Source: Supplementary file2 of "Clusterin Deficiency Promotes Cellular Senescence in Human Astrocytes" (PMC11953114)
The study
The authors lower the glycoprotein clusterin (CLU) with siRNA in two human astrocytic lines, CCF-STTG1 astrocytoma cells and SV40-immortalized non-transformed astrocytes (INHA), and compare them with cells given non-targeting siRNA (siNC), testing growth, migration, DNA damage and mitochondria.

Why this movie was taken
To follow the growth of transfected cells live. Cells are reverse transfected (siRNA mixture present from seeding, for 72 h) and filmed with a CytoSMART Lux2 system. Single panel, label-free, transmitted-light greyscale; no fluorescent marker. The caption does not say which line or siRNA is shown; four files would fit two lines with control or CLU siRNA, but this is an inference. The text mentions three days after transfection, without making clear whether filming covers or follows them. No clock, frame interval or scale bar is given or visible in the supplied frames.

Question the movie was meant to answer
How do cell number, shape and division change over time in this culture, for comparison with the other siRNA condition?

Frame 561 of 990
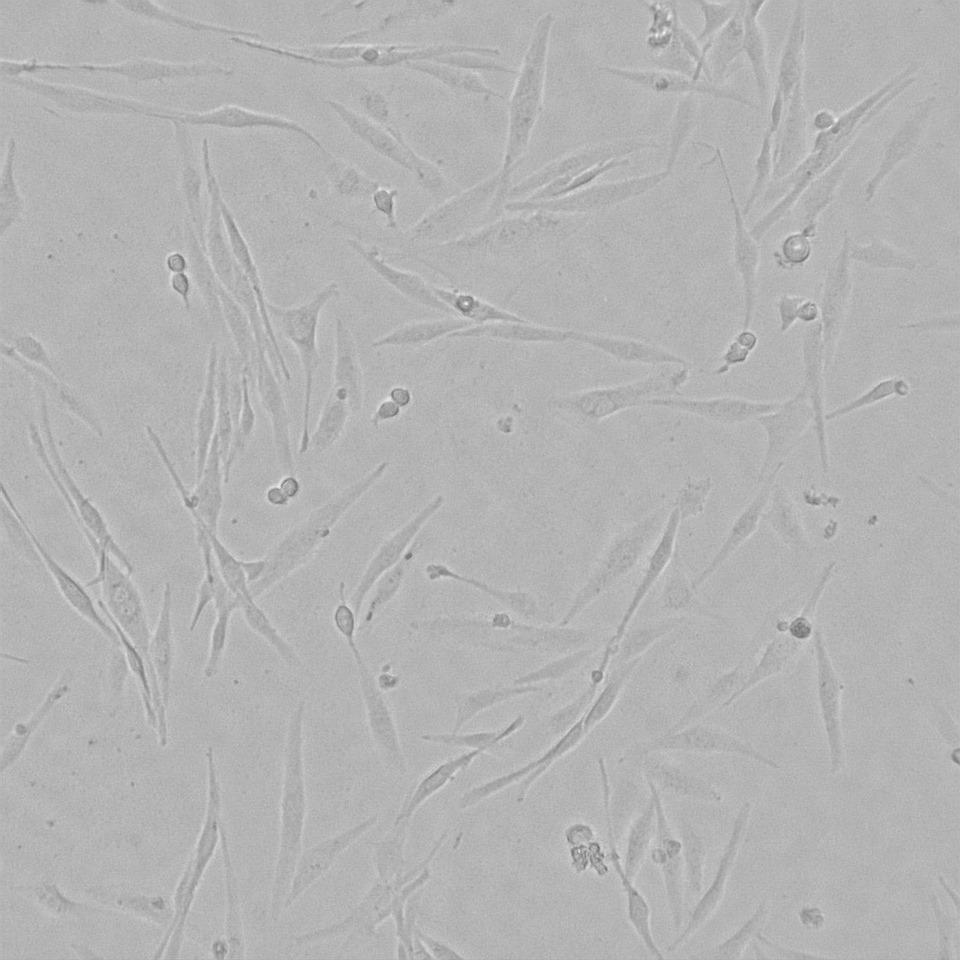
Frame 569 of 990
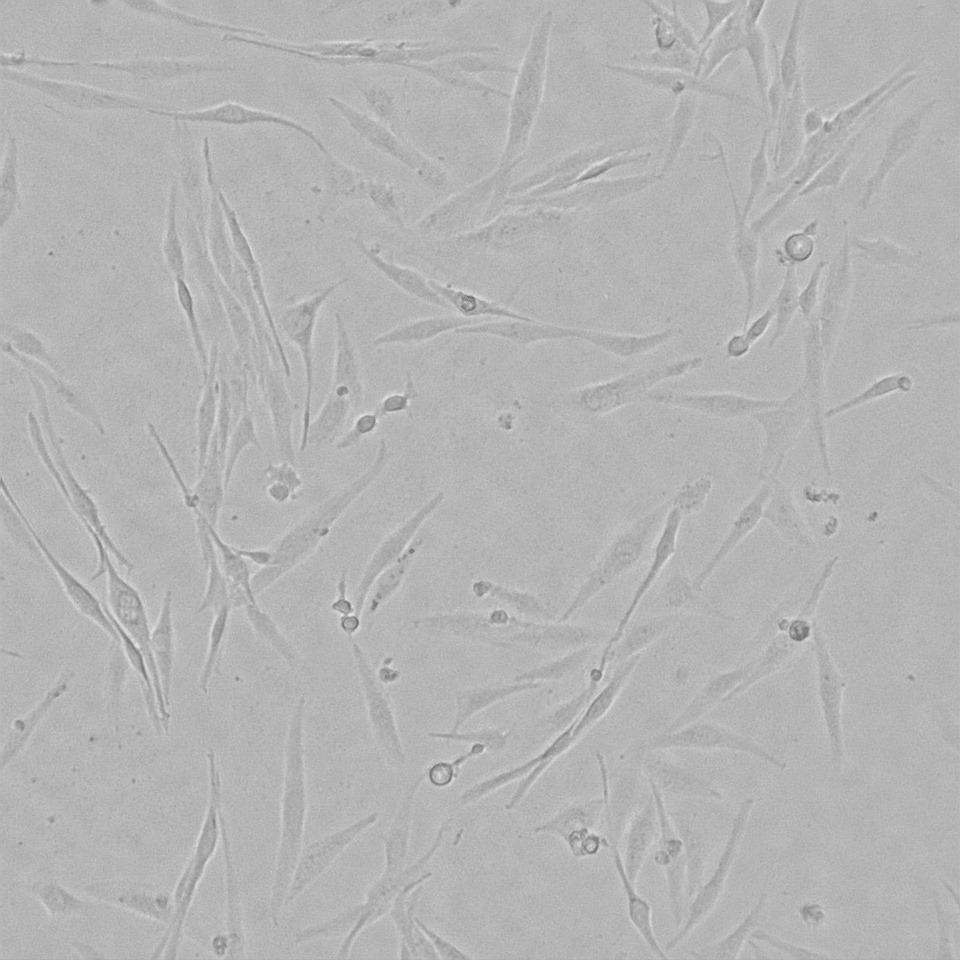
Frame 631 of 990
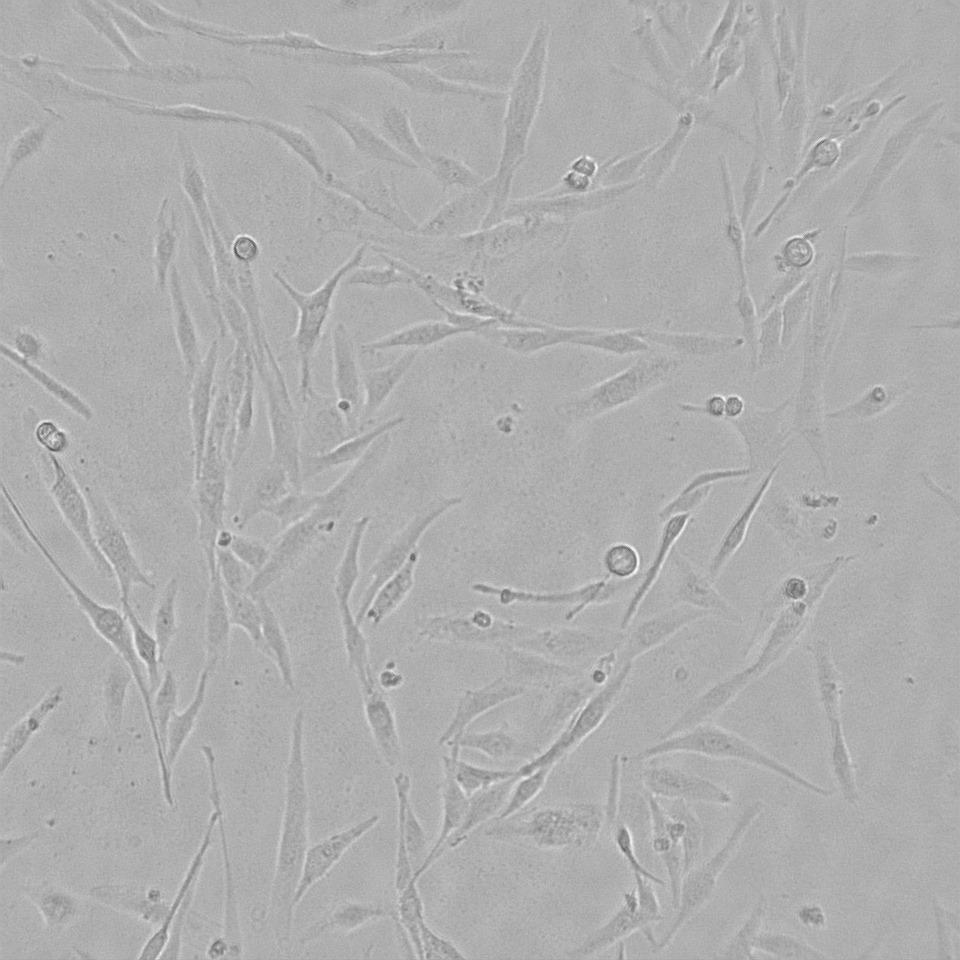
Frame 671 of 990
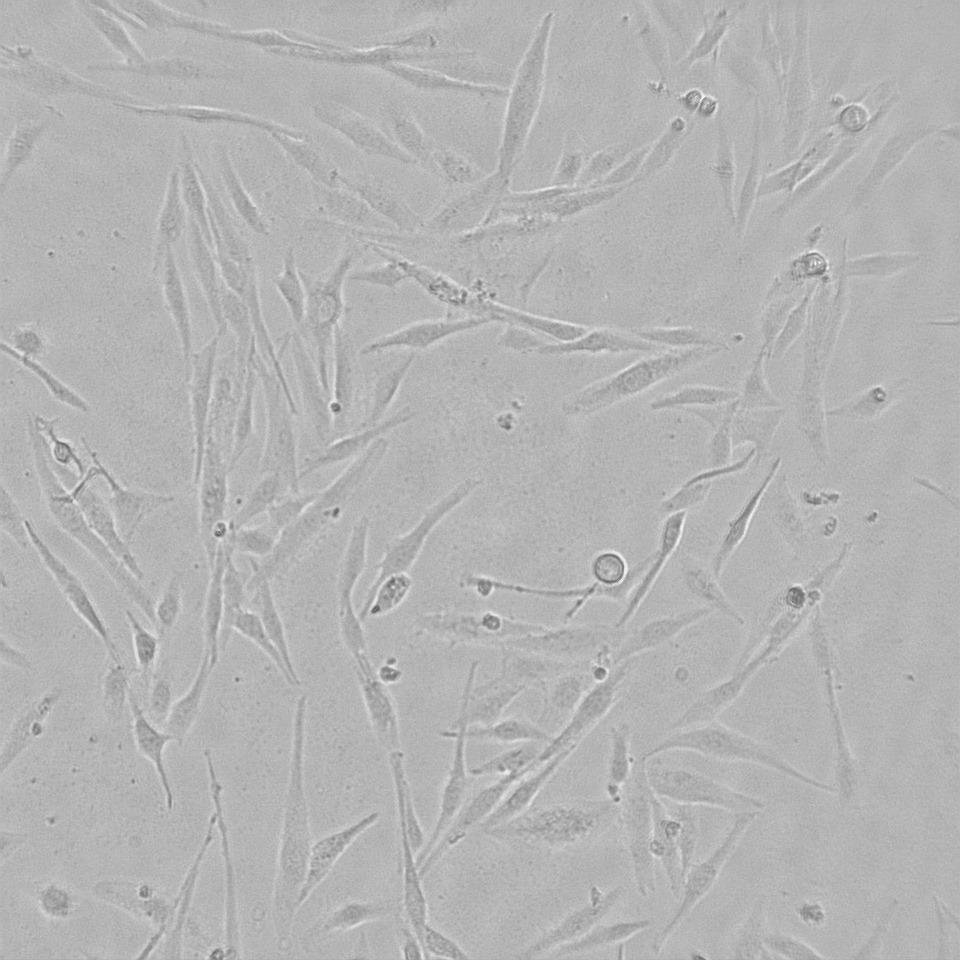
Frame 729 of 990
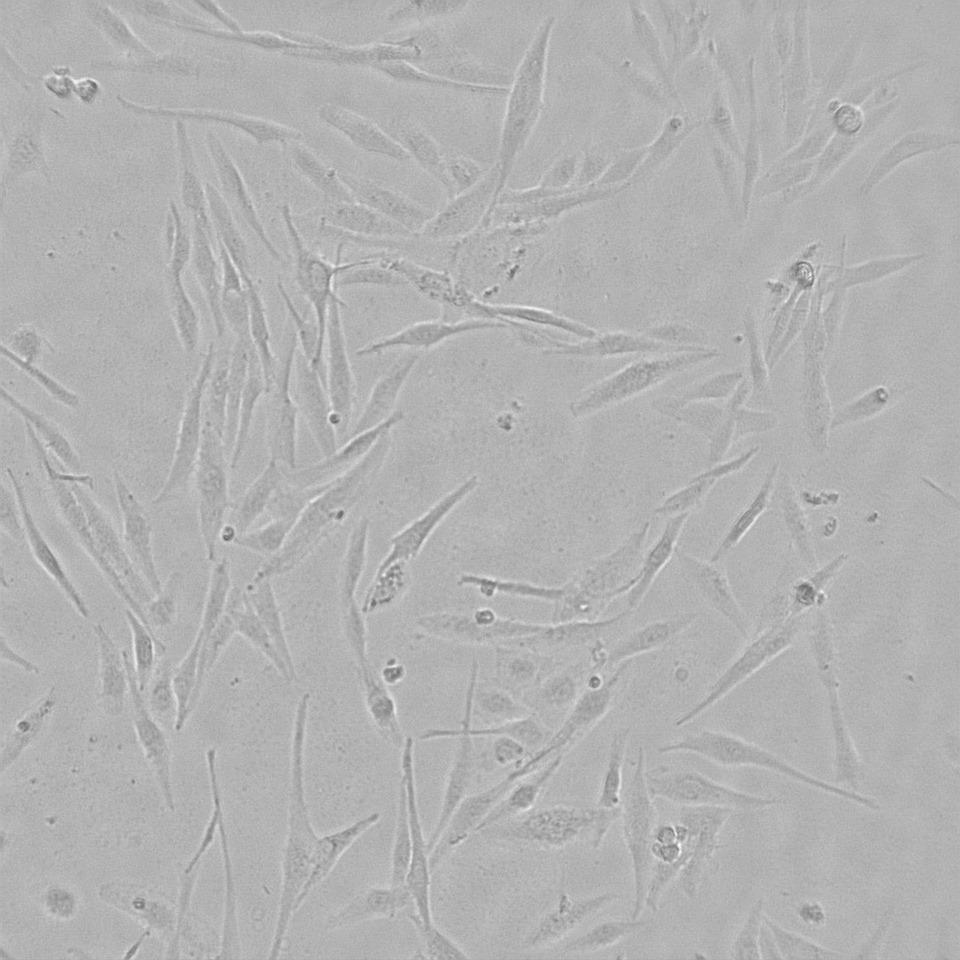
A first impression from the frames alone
A tethered mitotic cell holds a faint turning bar for about 90 frames, then leaves mitosis with violent blebbing. Seen: a spindle becomes a smooth sphere by 593 and is still undivided at 622, 631, 650 and 671. At 678 it is a beaded, blebbing chain, and by 729 a thin granular sheet. Ordinary neighbours cleave in about 6 to 16 frames. The notes report a faint bar that changes angle. Established: an unsatisfied spindle checkpoint holds cells in metaphase, and a metaphase plate can rotate while it is held. Inference: the checkpoint was satisfied late and cortical contractility was then abnormal. Only one daughter could be traced with any confidence, so re-fusion into a binucleate cell is possible.

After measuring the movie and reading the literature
A dividing cell stalls, then divides with blebbing
One human astrocytic cell stayed round, with a bar that looks like its chromosome plate turning inside it, for about 90 frames, some 15 times longer than most of its neighbours, before it blebbed and split into two bodies whose later fate (two cells, or one fused cell) cannot be told.

What cannot be tested comes first: there is no DNA or tubulin marker, no condition label and no frame interval, so chromosome state, clusterin dependence and the cause of the delay stay open. A test for two nuclei after division was tried and was inconclusive.

A cell right of centre enters mitosis on screen. It is a flat spindle at frame 577, contracts at 579-581 and is a smooth sphere by 583. It stays undivided until 671, elongates at 673 and becomes a beaded, blebbing chain at 675-677. The round phase is 90 frames, give or take two.

Inside is a dark bar with bright flanks, plain at 585, 643-647, 651-653, 657 and 663-669, but unresolved in most of 587-641. Its angle differs by tens of degrees between clear frames. That rests mainly on the eye: only 14 of 46 frames passed the orientation threshold, four of five barred control cells failed it, and a focus change near 631 sharpens the bar. Ordinary neighbours show the same bar and then cleave, so I read it as the metaphase plate.

About 47 ordinary divisions, read by eye, took 4-16 frames from rounding to cleavage, median about 6. The target is about fifteen times slower.

The first reader missed the outcome. At 681-693 there are two touching, similar spheres: the cell appears to cleave. Both flatten from 695 into a granular patch; whether they stay two cells or re-fuse cannot be told.

The proposed link between delay and abnormal contractility fails a simple control. At least 10 of the 47 ordinary divisions also bleb, and one at 655-657 reached a similar measured length.

Delay is not unique. Three other long rounds occur here, all starting after about frame 499, with differing ends. MOESM1 has one 110-frame round that re-spreads as one cell, and MOESM4 three of about 30-48 frames. MOESM3 could not be scored. The whole sequence was traced in one cell only. Late onset would also fit light or transfection stress.

The best explanation is a sporadic prolonged metaphase ending in anaphase; a checkpoint-type hold is inferred.

The paper cites the videos only for growth arrest; Figs 1-2, the passages and supplement text examined report no mitotic timing. Spontaneous long metaphase (PMC8257792) and blebbing at metaphase exit, also in sham-treated cells (PMC4444126), are known. This is a clear but ordinary example.

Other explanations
1) Dying or floating non-mitotic sphere with an optical fringe: against - bar matches ordinary mitoses, and the cell splits into two similar spheres that flatten; about 3%.
2) Daughters re-fuse into one binucleate cell (compatible with the best explanation): for - after 695-703 a single granular patch and later one clear nuclear region; against - two separate spheres for several frames, boundaries lost under overlapping neighbours, no two nuclei in one outline shown; about 30%.
3) Slippage without segregation followed by ectopic furrowing: blebs could mimic cleavage; two equal spheres argue against; about 9%.
4) Effect of clusterin loss: condition unlabelled; delays in both MOESM1 and this movie, and in MOESM4; about 5%.
5) Phototoxicity or siRNA/lipid stress as the cause: all 4 long rounds begin after about frame 499, which fits, but divisions are also commoner then; untested.
6) Tethering to the strand delays mitosis: ordinary cells also keep retraction fibres (e.g. 501-509, 931-941) and divide on time; about 3%.

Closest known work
Nearest opened: PMC8257792 (passages): unperturbed oesophageal adenocarcinoma lines filmed with hours-long metaphase plates, some slipping. Same: spontaneous long metaphase-like hold with mixed fates. Differs: DNA-labelled, other line; passages read do not describe plate turning.
PMC4444126 (passages opened): blebbing at metaphase exit under electric fields, with binucleation after furrow regression or successful division; sham-treated cells also bleb at lower rates; cites violent blebbing and spindle rocking after anillin/septin/ECT2 loss. Differs: imposed perturbation; metaphase plates formed at similar rates.
Left as new: only the setting (unlabelled astrocytic siRNA cultures) and one traced example.
Abstracts only: PMC8065111 (polar actin and cytokinesis), PMC5839792 (spindle dynamics and anaphase onset), PMC4044692 (prolonged mitotic arrest). Search for clusterin with mitosis returned no clusterin paper.

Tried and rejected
Line-filter bar angles were noisy and not used. Structure tensor failed four of five barred positive controls. Bleb extent spoiled by touching neighbours and did not set the target apart. Averaging frames to find two nuclei blurred moving cells. First detector run gave no output; rerun. Movie checks: no duplicated frames; large image changes at 631-669 suggest focus/brightness shifts, so the sharper bar after 631 partly reflects optics. Detector tracks are fragmentary, so ordinary timings and the joins of long rounds (499-557 across stage jumps) were read by eye, unblinded. MOESM3 dark round bodies were mostly debris or dead cells.

